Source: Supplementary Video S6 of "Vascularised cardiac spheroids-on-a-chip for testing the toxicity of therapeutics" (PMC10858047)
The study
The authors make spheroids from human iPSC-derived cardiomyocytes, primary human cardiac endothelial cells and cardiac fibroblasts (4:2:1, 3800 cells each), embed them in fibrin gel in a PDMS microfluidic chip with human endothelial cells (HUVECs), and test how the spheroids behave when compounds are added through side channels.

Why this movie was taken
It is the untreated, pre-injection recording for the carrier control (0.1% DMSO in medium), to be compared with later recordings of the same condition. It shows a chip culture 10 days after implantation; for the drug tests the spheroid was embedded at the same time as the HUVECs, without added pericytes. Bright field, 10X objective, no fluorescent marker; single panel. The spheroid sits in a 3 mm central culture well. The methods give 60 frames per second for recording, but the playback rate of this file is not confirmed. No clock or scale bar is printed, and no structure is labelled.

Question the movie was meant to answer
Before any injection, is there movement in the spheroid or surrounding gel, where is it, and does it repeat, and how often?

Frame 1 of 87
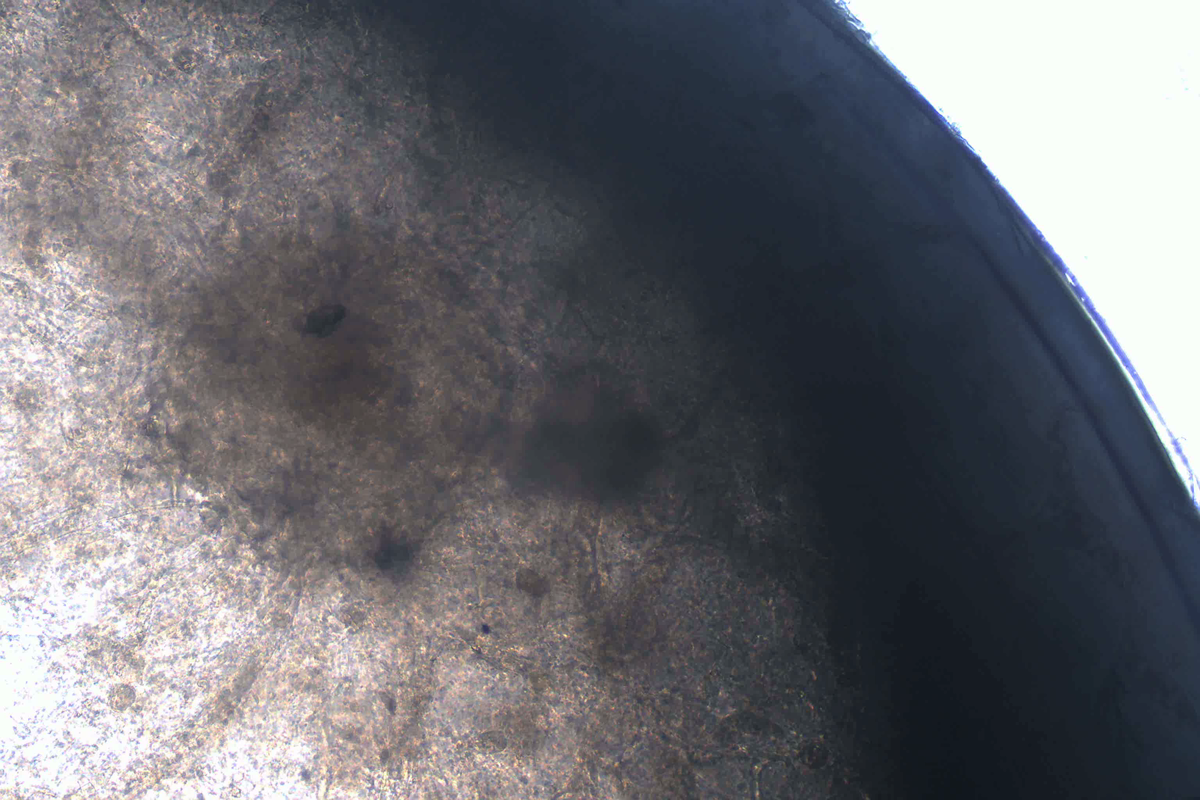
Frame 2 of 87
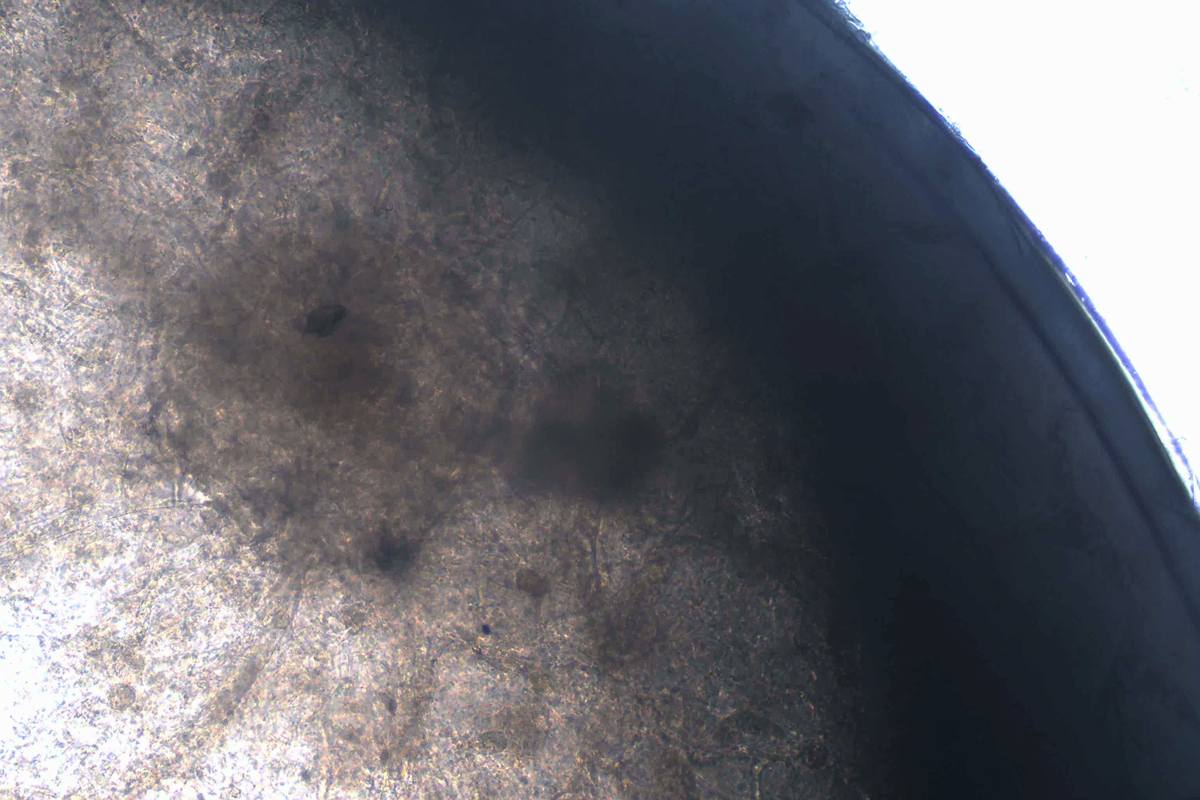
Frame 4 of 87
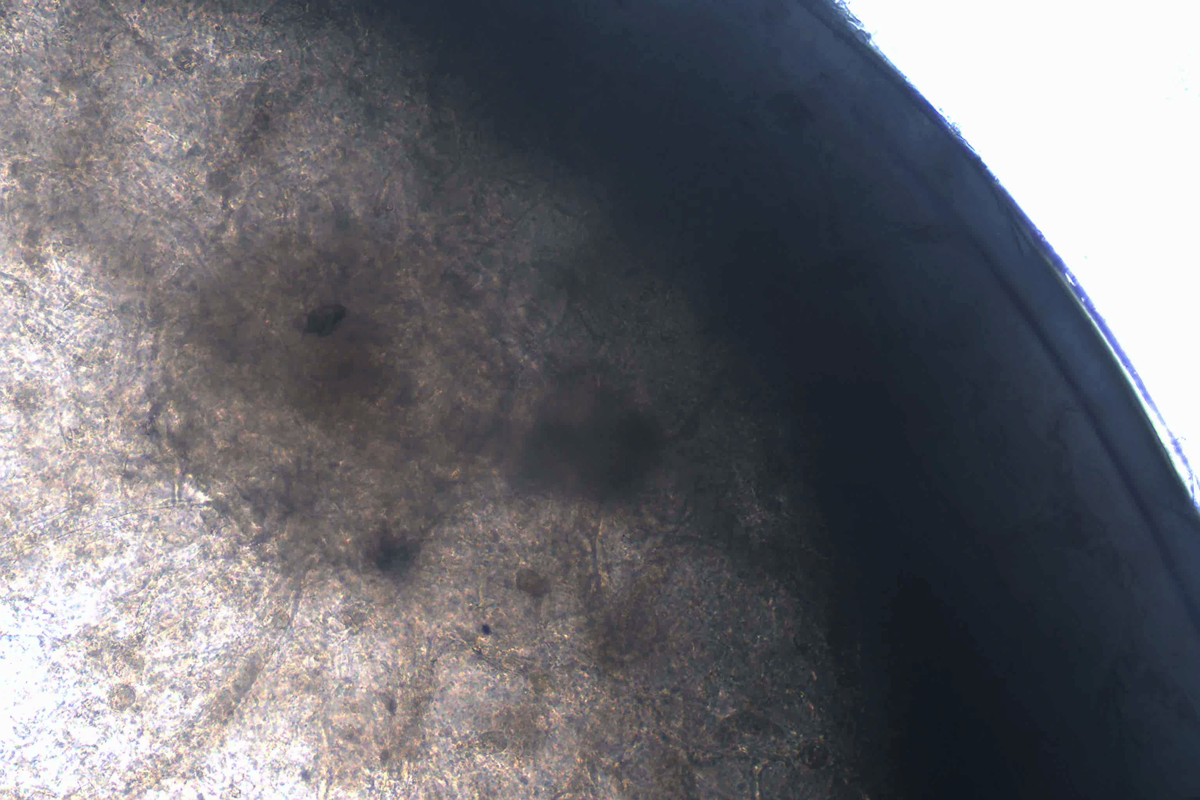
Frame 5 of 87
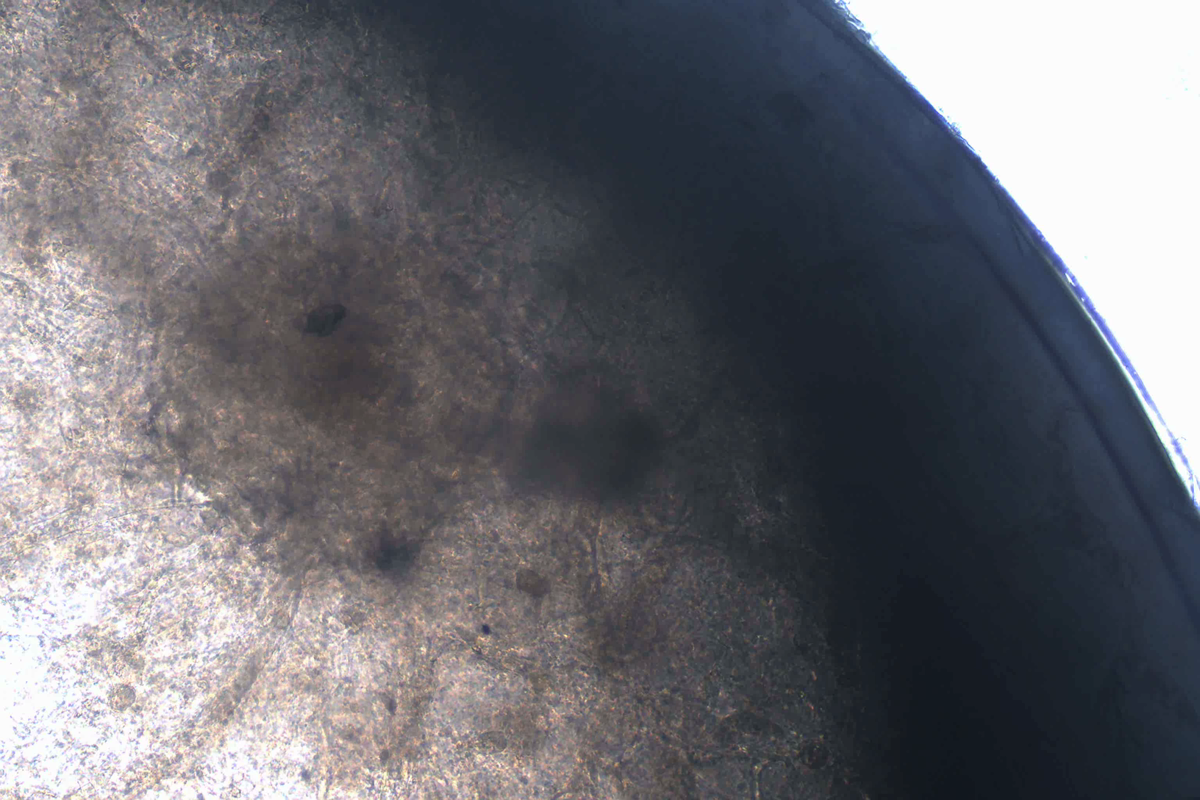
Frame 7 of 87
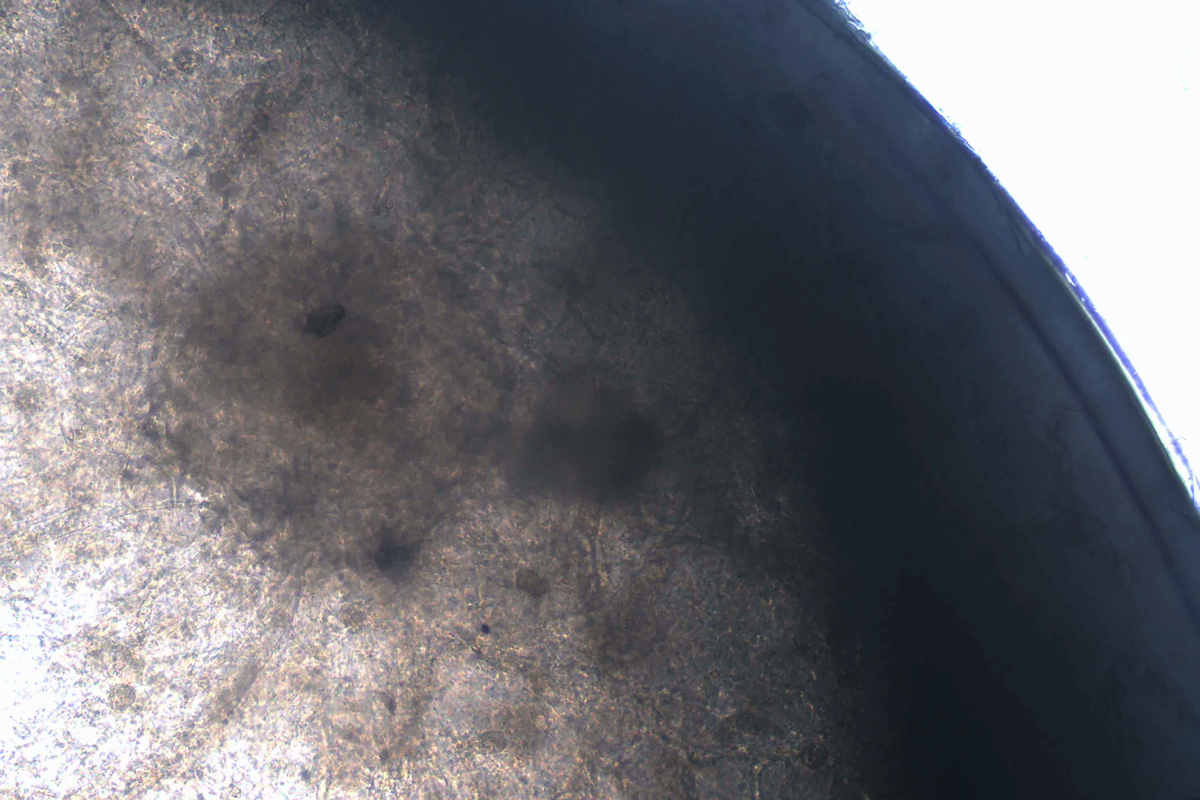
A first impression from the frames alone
The beat pattern repeats almost exactly every 30 frames, five beats per repeat. Seen: shortened blocks in the kymograph and notes fall at about 6-7, 12, 17-19, 24, 29-31, then 36-37, 42, 47-49, 54, 59-61, then 66-67, 72, 77/78-79, 84. Adding 30 maps nearly every block onto the next, including its length. The template also predicts frame 1 as shortened, as note 1 read it. Onset intervals run roughly 6, 5, 7, 5, 7 and repeat. The notes give only 'five to seven frames, mean 6.0'. Inference: the uneven intervals are probably not biological variability. A very steady pacemaker beating in a simple ratio to a sampling clock that repeats some images would give this pattern. If so, accumulated drift is under about one frame over ten beats, which is tight for spontaneous beating. A looped or re-timed file would also give it. The small difference between the third beats (a partial onset noted at 17 and 47, not at 77) weakly argues against an exact loop. This decides whether the file can support any beat-variability measure.

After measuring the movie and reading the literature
Repeated video frames create the 30-frame beat pattern
In this one video the heart spheroid beats steadily about once every six frames, and the file shows some camera images twice on a fixed schedule, so the two rhythms together make an uneven pattern that repeats every 30 frames and is not a property of the tissue.

What is untested comes first: the timestamped original is not available, so the step that repeated the images, the true beats per minute and aliasing stay open. The claim about the 30-frame pattern concerns one movie of one spheroid.

The spheroid contracts rhythmically, with movement at its lower-left border and in nearby gel. The uneven beat spacing repeats every 30 frames, as the reader wrote: the beat signal matches itself at 0.97 after 30 frames and 0.95 after 60, but at 0.71 after one beat of 6 frames. Direct displacement of two tissue patches shows the same (0.94 and 0.92 at lag 30), while the well wall does not (0.13).

It is not a looped clip. No images 30 frames apart match (fine-texture correlation at most 0.78), while 22 neighbouring pairs are near-copies (at least 0.994), and brightness drifts steadily. Those copies follow a 4, 4, 4, 3 spacing, close to a 15-frame cycle. A 6-frame beat and a 15-frame cycle realign every 30.

Counting only different images, a steady beat of 5.996 frames explains 97.4% of the signal, against 84.7% in file time. The S6 schedule also finds the repeats in 6 of 6 movies better than any of 14 shifted schedules. Five movies with other beat periods lack S6's strong lag-30 repeat, S9 (period near 10) coming closest at 0.63. The reader's exception at frame 77 is where the schedule slips by one frame.

Results against a simple picture: one predicted repeat (36-37) is not seen, probably hidden by a codec refresh. S12 and S15 break the schedule at two and one further places, and in both a shifted schedule gives a more regular beat. A beat fitted to half of S6 predicts the other half only moderately (R2 0.72 and 0.81), because the beat slows by about 3%. Whether that is the tissue or uneven camera timing cannot be told.

Re-timed intervals vary by about 1.8%, which is ordinary: electrode recordings give 2-3% (PMC6773847). Two per cent random jitter would still give a strong 30-frame match, so the match is no sharp test of steadiness.

The paper counts beats by eye and plots mean rates only; the text, Figs 1, 6, 7 and Figs S9-S11 do not mention repeated images. Beat counts from S6 remain usable if there is no aliasing; most of its apparent interval unevenness comes from file timing.

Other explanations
1. Looped or spliced file, under 1%. For: near-perfect lag-30 beat pattern. Against: 0 of 57 lag-30 pairs match; brightness drifts steadily.
2. A five-beat biological rhythm, about 1-2%. For: uneven file intervals. Against: 13 re-timed intervals of 5.77-6.17 frames, CV 1.8%, without the 5/7 alternation; schedule shared by 6 of 6 movies.
3. Codec refresh every 12 frames (two beat periods) makes the rhythm, about 1%. For: refresh pulses visible in S8 and S9. Against: displacement shows the same pattern in two tissue patches but not at the well wall; movies with that pulse have other periods.
4. Stroboscopic aliasing, several real beats between images, perhaps 5%, compatible with the best explanation; cannot be tested. There are about 4.4 images per apparent beat. If 6 frames equals the mean device rate of about 40 beats/min (Fig. 7A), the file has about 4 frames per second, not 60 (inference).

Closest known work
PMC6773847 (opened, passages): electrode recordings of beating clusters give mean interval CV 0.030 (19 hiPSC) and 0.020 (21 hESC). Same question of regularity, but true time stamps. S6's re-timed CV, about 0.018 over 13 intervals from one spheroid, includes measurement error and the slow trend, and is ordinary.
PMC8178324 (opened, passages): inter-beat intervals and CV of mouse and hES clusters from video displacement; no frame-repeat issue in the passages read.
PMC5968354 (not opened; abstract): high-speed video for sinoatrial beat variability.
Left as new: only the timing defect of these files, a technical point. Four searches found no paper on it.

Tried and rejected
Raw frame difference at lag 30 was dominated by slow drift. A fixed difference threshold gave false repeats in S8 and S15, so the S6 schedule was tested as a prediction. Wall noise at lag 30 was confounded by drift. My earlier reading that the 2% slowing was only measurement error was dropped after the trend test. The reader's 'tight for spontaneous beating' is not upheld: 2% random interval jitter still gives a median lag-30 correlation of 0.95 (5-95% 0.85-0.99). The reader's 'under about one frame of drift' holds: per-beat timing residuals run from -0.16 to 0.25 frames. In S9 the periodic fit is poor (R2 about 0.74), so its beat regularity is uncertain. No frame rate was recovered.

